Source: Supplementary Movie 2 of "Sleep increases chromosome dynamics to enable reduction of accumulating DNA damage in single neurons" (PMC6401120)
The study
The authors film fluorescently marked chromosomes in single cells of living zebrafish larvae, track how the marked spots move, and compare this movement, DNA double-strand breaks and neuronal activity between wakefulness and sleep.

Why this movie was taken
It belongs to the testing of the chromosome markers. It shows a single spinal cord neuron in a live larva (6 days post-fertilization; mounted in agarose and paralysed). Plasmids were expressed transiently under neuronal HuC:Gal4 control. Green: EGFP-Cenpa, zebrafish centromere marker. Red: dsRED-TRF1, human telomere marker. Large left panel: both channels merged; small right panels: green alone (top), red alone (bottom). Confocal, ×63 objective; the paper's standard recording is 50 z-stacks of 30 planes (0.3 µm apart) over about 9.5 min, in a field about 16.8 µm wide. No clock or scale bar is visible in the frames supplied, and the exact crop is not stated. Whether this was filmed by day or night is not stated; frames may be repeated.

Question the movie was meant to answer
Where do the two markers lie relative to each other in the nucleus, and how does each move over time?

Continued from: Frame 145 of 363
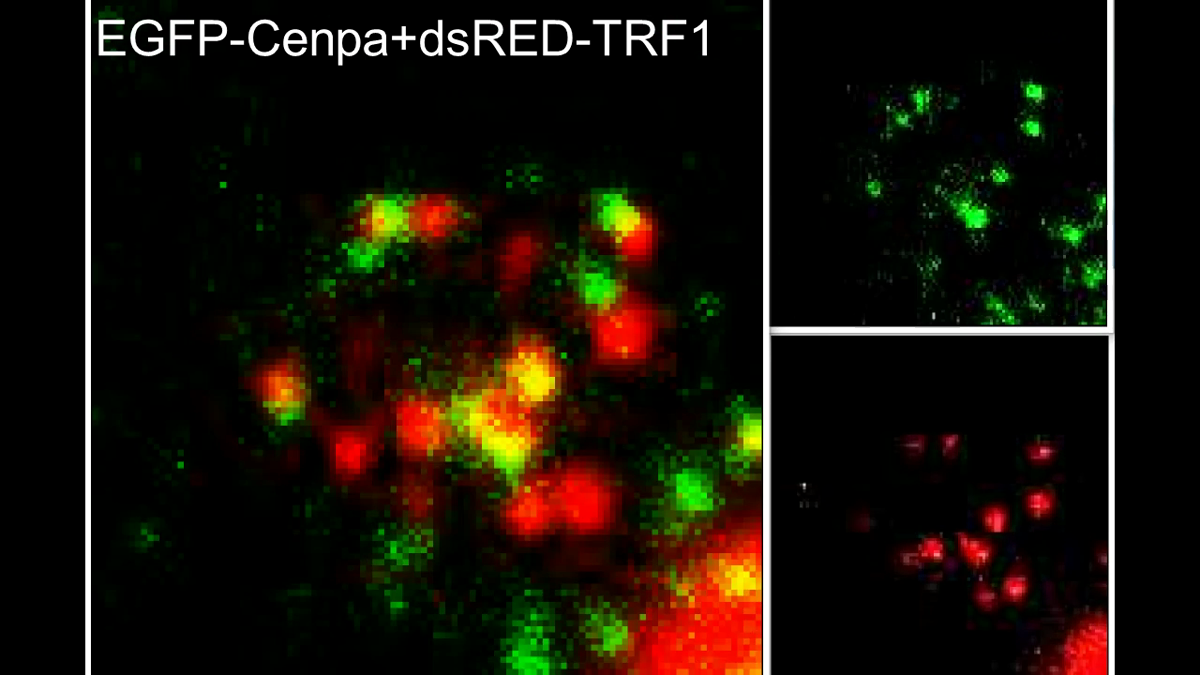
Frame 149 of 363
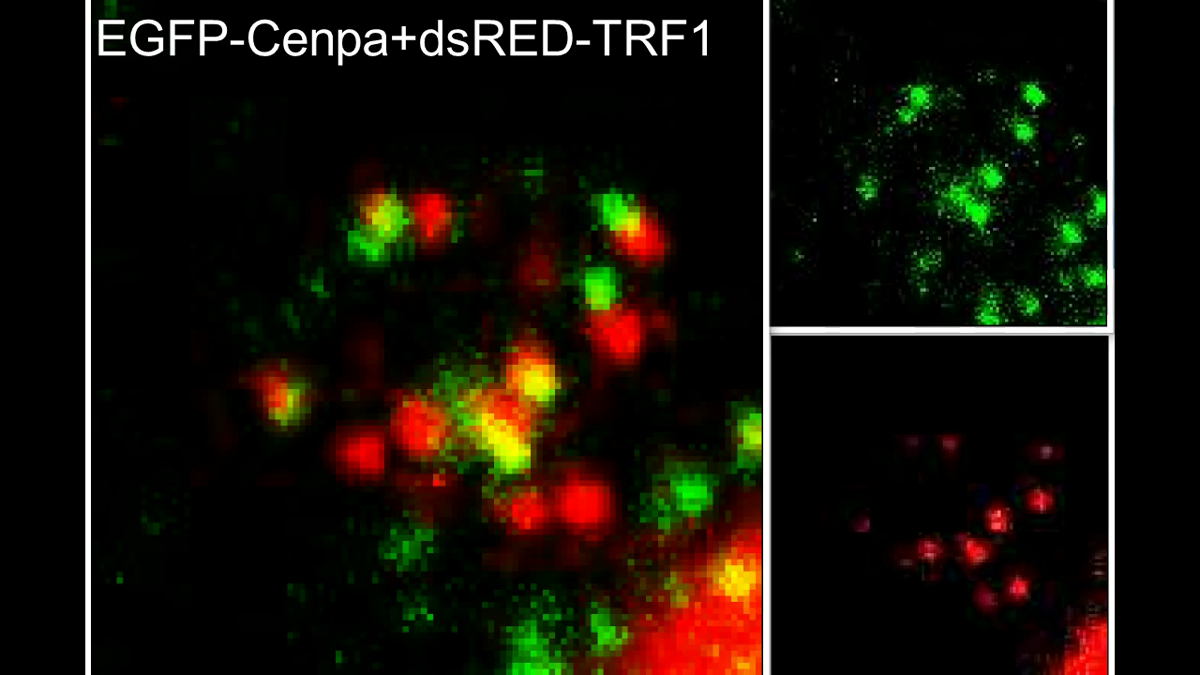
The centromere and telomere loci loosen slightly within their territories, but this is the same physical step shown at frame 73, since every merged detail returns. In the outermost pair, Cenpa and TRF1 shift from stacked to partly side by side. In the smaller central pair, TRF1 extends past one side of Cenpa, while in the larger body Cenpa stays along its usual flank. The far Cenpa foci draw together and the telomere pair below the centre parts slightly. The step therefore adds no independent measure of mobility.

Within it, the TRF1 focus next to the outermost pair moves toward the centre by less than half a focus width, whereas the rounded edge focus hardly moves. Such unequal shifts cannot be drift of the whole nucleus, and fit separately tethered chromatin. TRF1 dims in its single-marker view without a matching change in the merge, but that view shows a later point of the recording, so loss from telomeres is not implied.

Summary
In this interphase nucleus of a spinal neuron, Cenpa marks centromeres and TRF1 marks chromosome ends. Both sit on decondensed chromatin that jiggles but is held in place, probably by the polymer itself, crowded neighbours and attachments. At frame 1 the markers form about ten foci each, spread through the nucleus. By frames 8–44, neighbours had shifted in different directions while the layout held. The telomere pair below the central group met and parted (frames 8, 14, 44, 57), and the smaller central Cenpa–TRF1 pair went from near coincidence to almost end to end, then partly recompacted (frames 1, 57, 69).

TRF1 in the merge faded to about a third of its frame 1 level while Cenpa lost about a quarter, then both jumped back at frames 72 and 145. The movie loops: there are only 25 distinct merged positions, repeating about every 73 frames, and frame 149 is frame 1. A standard recording has 50, so this is perhaps half a recording or every second stack, and its duration is uncertain. Events from frame 73 on are replays, apart from the first step. The TRF1-only view shows the same positions about 17 out of step with the merge and restarts near frames 24 and 100, so the two cannot be compared at one moment.

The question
The movie answers partly. For position, the answer is fairly clear: centromere and telomere foci intermingle without polar separation. Five of eight Cenpa foci lie within about one focus width of TRF1 at frame 1, where rotating one marker against the other predicts two or three, so proximity may slightly exceed chance. Overlap may be shared clusters or loci too close to resolve.

For movement, both markers jiggle locally. Clear foci shift by roughly a sixth of a focus width per position, and over the pass their whole range stays below one focus width. Opposite shifts of neighbours argue against whole-nucleus drift. Cenpa and TRF1 steps are similar in size. This is constrained motion, as for telomeres and centromeres in cultured mammalian cells [PMC4560783], but without depth, a scale bar or a reliable clock, speeds cannot be given.

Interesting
1. The larger central centromere–telomere body stays together with Cenpa weighted to the same side throughout the pass, while its spacing fluctuates (frames 1, 44, 57). It could be a heterochromatin cluster, perhaps beside a nucleolus, or chromosomes with centromeres near their ends. I am fairly sure it persists, but unsure of its cause. A nucleolar marker and chromosome-specific FISH would test this.

2. Far fewer foci appear than the 50 centromeres and 100 telomeres of a diploid nucleus. Mouse neurons do cluster centromeres into fewer sites than chromosomes [PMC1702546], but dim foci, missing planes or dsRED clumping could explain it here. My confidence in clustering is low to moderate. Super-resolution counting with endogenous tags, a monomeric TRF1 fusion and telomere FISH would decide.

3. The two telomere foci below the centre meet repeatedly within one pass, and the smaller central pair loosens slowly. The meetings suggest shared confinement, without demonstrating binding; I am fairly sure of them in projection, but not in depth. The slow loosening is less certain, because a rim pair tightens as its TRF1 shifts the same way, as a drift between channels would cause. Faster 3D tracking with a fixed two-channel reference, and ATP-depleted cells, would separate chance meetings from active or adhesive ones.

